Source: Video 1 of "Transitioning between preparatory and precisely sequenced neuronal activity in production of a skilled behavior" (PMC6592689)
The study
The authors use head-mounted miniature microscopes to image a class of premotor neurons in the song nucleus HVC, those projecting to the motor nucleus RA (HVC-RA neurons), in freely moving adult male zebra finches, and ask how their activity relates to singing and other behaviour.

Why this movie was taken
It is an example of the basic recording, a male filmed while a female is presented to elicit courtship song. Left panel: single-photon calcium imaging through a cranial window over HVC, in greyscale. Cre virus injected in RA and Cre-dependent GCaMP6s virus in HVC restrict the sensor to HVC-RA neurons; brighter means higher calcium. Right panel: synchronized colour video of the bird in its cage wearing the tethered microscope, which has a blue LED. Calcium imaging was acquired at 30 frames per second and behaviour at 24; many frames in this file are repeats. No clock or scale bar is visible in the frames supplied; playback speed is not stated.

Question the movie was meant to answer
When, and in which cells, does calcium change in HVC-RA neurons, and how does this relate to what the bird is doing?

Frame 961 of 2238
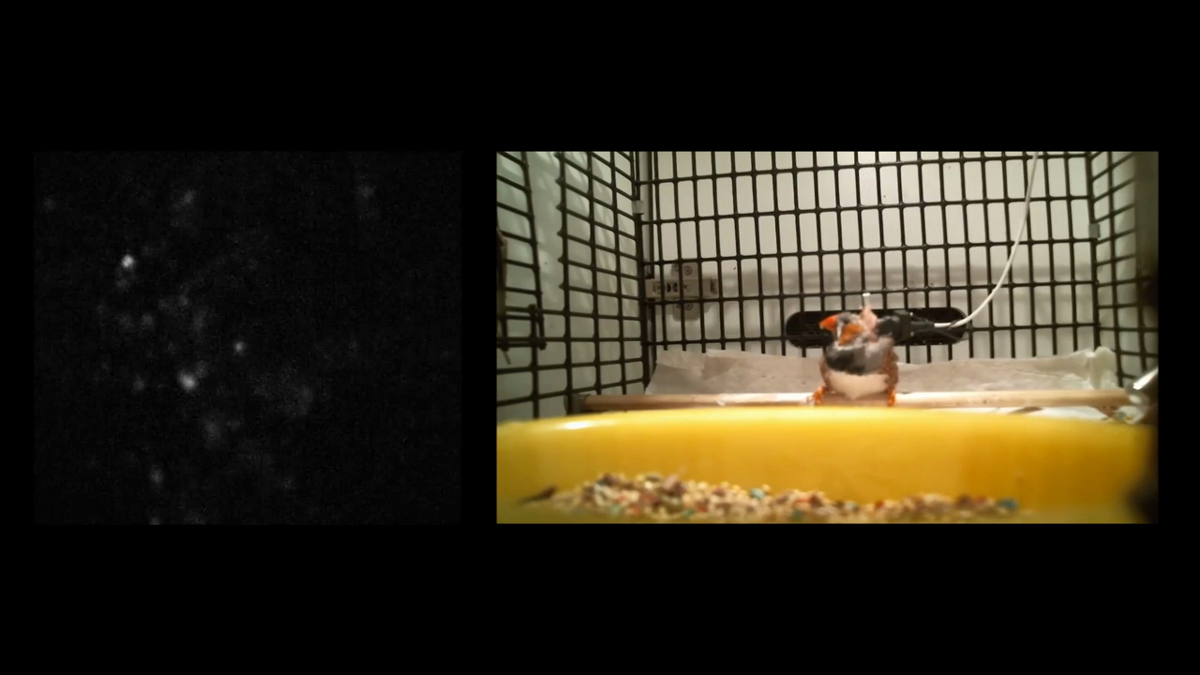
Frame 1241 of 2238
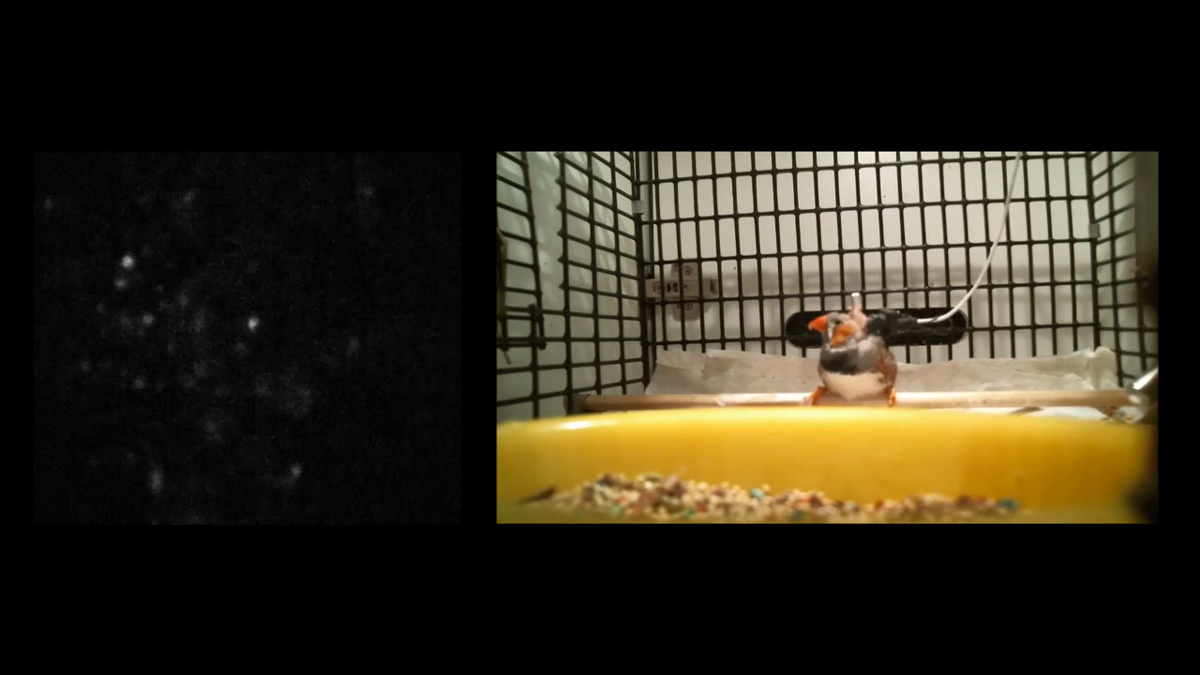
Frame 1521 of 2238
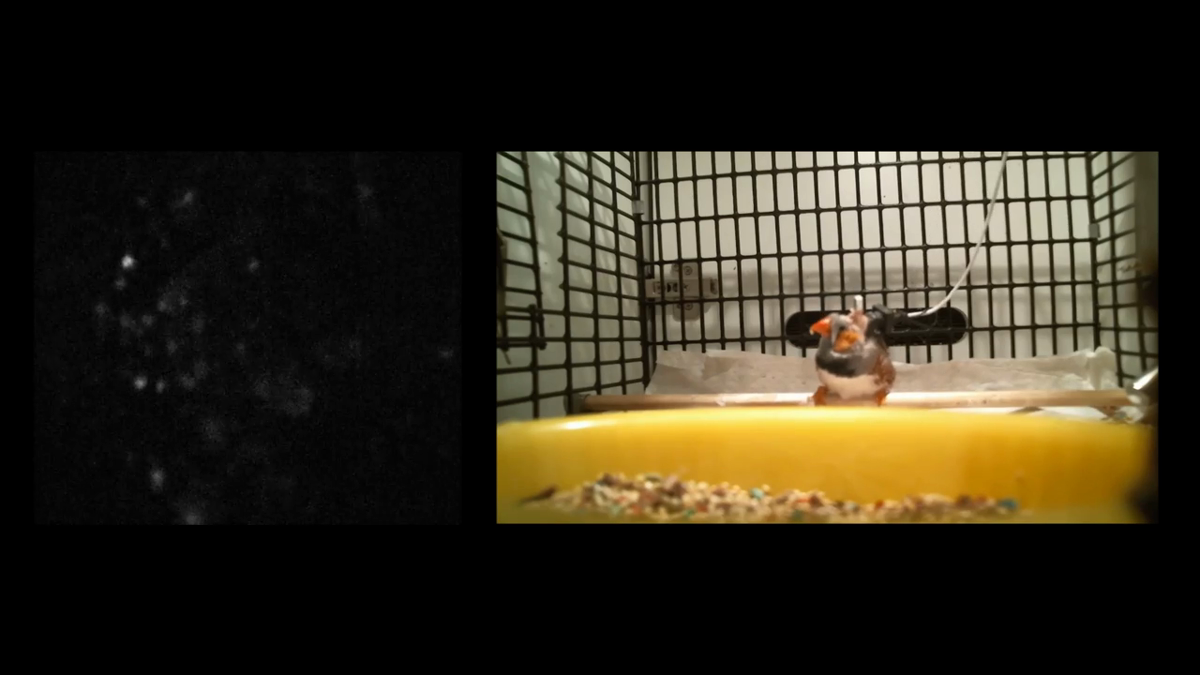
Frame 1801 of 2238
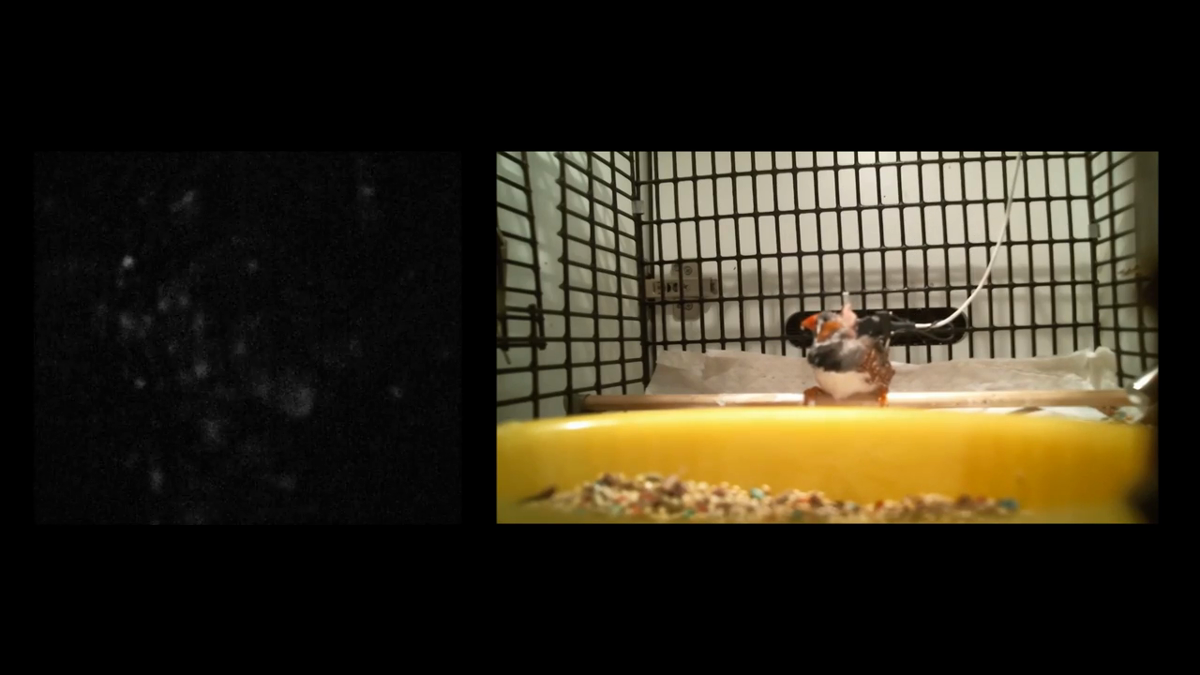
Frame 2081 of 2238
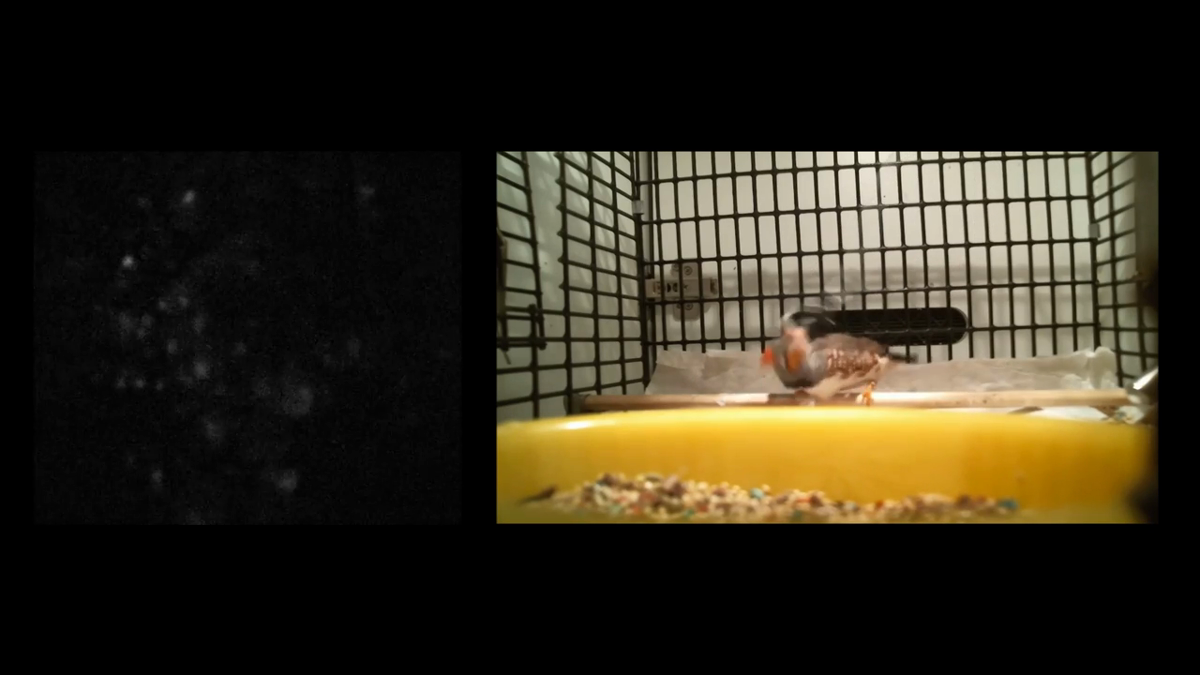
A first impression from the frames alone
Part of the entry ensemble re-fires three times without any following rhythm. From the notes: events near 1060, 1335 and 1827 each light about eight to ten somata overlapping the set that fired at female entry. Seen: residual or ongoing activity in these cells at 1086 and 1342. He is perched with the beak apparently closed and no rhythm follows. Inference: a recurring cell group can be recruited outside the bout, perhaps by a soft call, a heard call, an aborted song start or spontaneous reactivation.

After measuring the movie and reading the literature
Some pre-song cells fire again without song
In one zebra finch, 10 of the 21 song-area cells that lit up as a female arrived, just before he sang, were active again later, and overlapping groups of 9, 5 and 7 of them lit up together at three moments 15 to 41 seconds after the song with no song following; a short call is the simplest explanation, but the movie has no sound to test it.

The test that would decide the cause, sound at the three events, cannot be run: the material has no audio and there is no second movie. What follows is one bird and three events.

The male sings soon after a female is put in. As she lands, 1-2 s before the song rhythm, 21 of 101 imaged HVC-RA spots light up. The first reader said part of this group fires three more times. It does: 9 of 13, 5 of 5 and 7 of 9 cells in the three events belong to the entry group, and 5 of the 21 join all three, while 11 of the 21 never fire again. A search not using chosen windows finds the entry pattern best at these three times (r=0.56, 0.41, 0.45; next 0.30), although the middle one passes only the 95% shuffle level. By cell number alone just the first event stands out.

One cell, ROI 11, is late by about a third of a second in 4 of 4 responses. Rank order over seven cells also agrees (W=0.83), but most differences are smaller than the 0.13 s sampling step, entry and the third event correlate at only 0.54, and two of the seven are not detected in the second event. I therefore do not claim a fine sequence.

He is not simply still: a small upward stretch accompanies 3 of 3 events. Fifteen other, larger head raises lack the pattern, but stretches as small as those at events 2 and 3 escaped the tracker, so a posture-linked response is not excluded. A lateral-motion artefact is unlikely (shift <0.3 px, other cells unchanged).

A short call is my best guess, about 50%. Identified HVC-RA cells burst at call onset and many also serve song (PMC6954284), and a call-linked burst is marked in another trial of apparently this bird. Against it, no call is marked in the matching trial and no beak opening is resolved.

The paper partly contains this. By inference the movie is O262 trial 135632, whose plotted event rate has small unlabelled peaks at the same times, and Fig. 3a, apparently the same bird, shows the same rows co-firing twice before song. Several supplements were not opened. What remains new is narrow: the same simultaneously imaged cells take part in the pre-song response and in three later isolated events without song. The trial's sound track could settle it.

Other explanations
1. Silent partial re-firing or aborted song preparation, about 20%. For: same cells as just before song, no song, no call marked. Against: posture raise at 3 of 3; the peaks stay below the paper's two-thirds line, reached only before song or short vocalisations. Untested without audio.
2. Heard female call, about 15%. For: female introduced, abrupt events, alerting stretch. Against: authors found no neuron responding solely to female presentation. Untested; whether she was still present is not visible.
3. Neural response to posture or arousal, about 12%. For: stretch at 3 of 3, slightly leading in event 3. Against: of 16 tracked upward moves >=3 px after frame 700 only 1 (event 1 itself) carried the pattern; 15 did not (core score -0.8 to 1.0 against 8.9). This test is incomplete: the tracker read only 1 px at events 2 and 3, so 2 of the 3 relevant stretches were below its threshold and stretches of that size were not controlled. The authors found no neurons responding during non-song movements such as eating and grooming.
4. Focus or motion artefact, about 3%. Against: shift <0.3 px, other ROIs unchanged, different delays per cell, decay outlasting head turns. Axial focus was not measured directly.

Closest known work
Nearest: PMC6954284 (Benichov & Vallentin 2020; opened, parts read). Same: identified HVC-RA neurons fire briefly outside song, at call onset (14/16), and 6/10 also in song. Differs: one cell at a time with audio, no simultaneous group, no link to cells active just before song.
PMC6592689 (source; opened): same recording; peaks plotted, repeated peri-song co-firing drawn in Fig. 3a, call-linked burst marked in another trial. Differs: no cell identity compared across isolated events in what I read.
PMC7406282 (opened, parts read): HVC units active before own stack calls and to female calls. Differs: single extracellular units, not an identified group.
LEFT AS NEW: only that the same simultaneously imaged HVC-RA cells (5 of 21 in all three) join the pre-song response and three later isolated events, in one bird. Replay searches returned nothing matching; closed-access papers were not searched.

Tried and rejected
Onset count alone as proof: fails for 2 of 3 events. A fine firing sequence: withdrawn, because only the lateness of ROI 11 exceeds the sampling step in 4 of 4. Any head raise as trigger: 15 of 16 tracked raises lack the pattern, but the tracker missed the stretches at events 2 and 3, so not fully rejected. Lateral motion and codec refresh: rejected. The late rise at 2217-2237 as a fourth repeat: 0 shared cells. Script failures: first ROI script and one plot, redone.

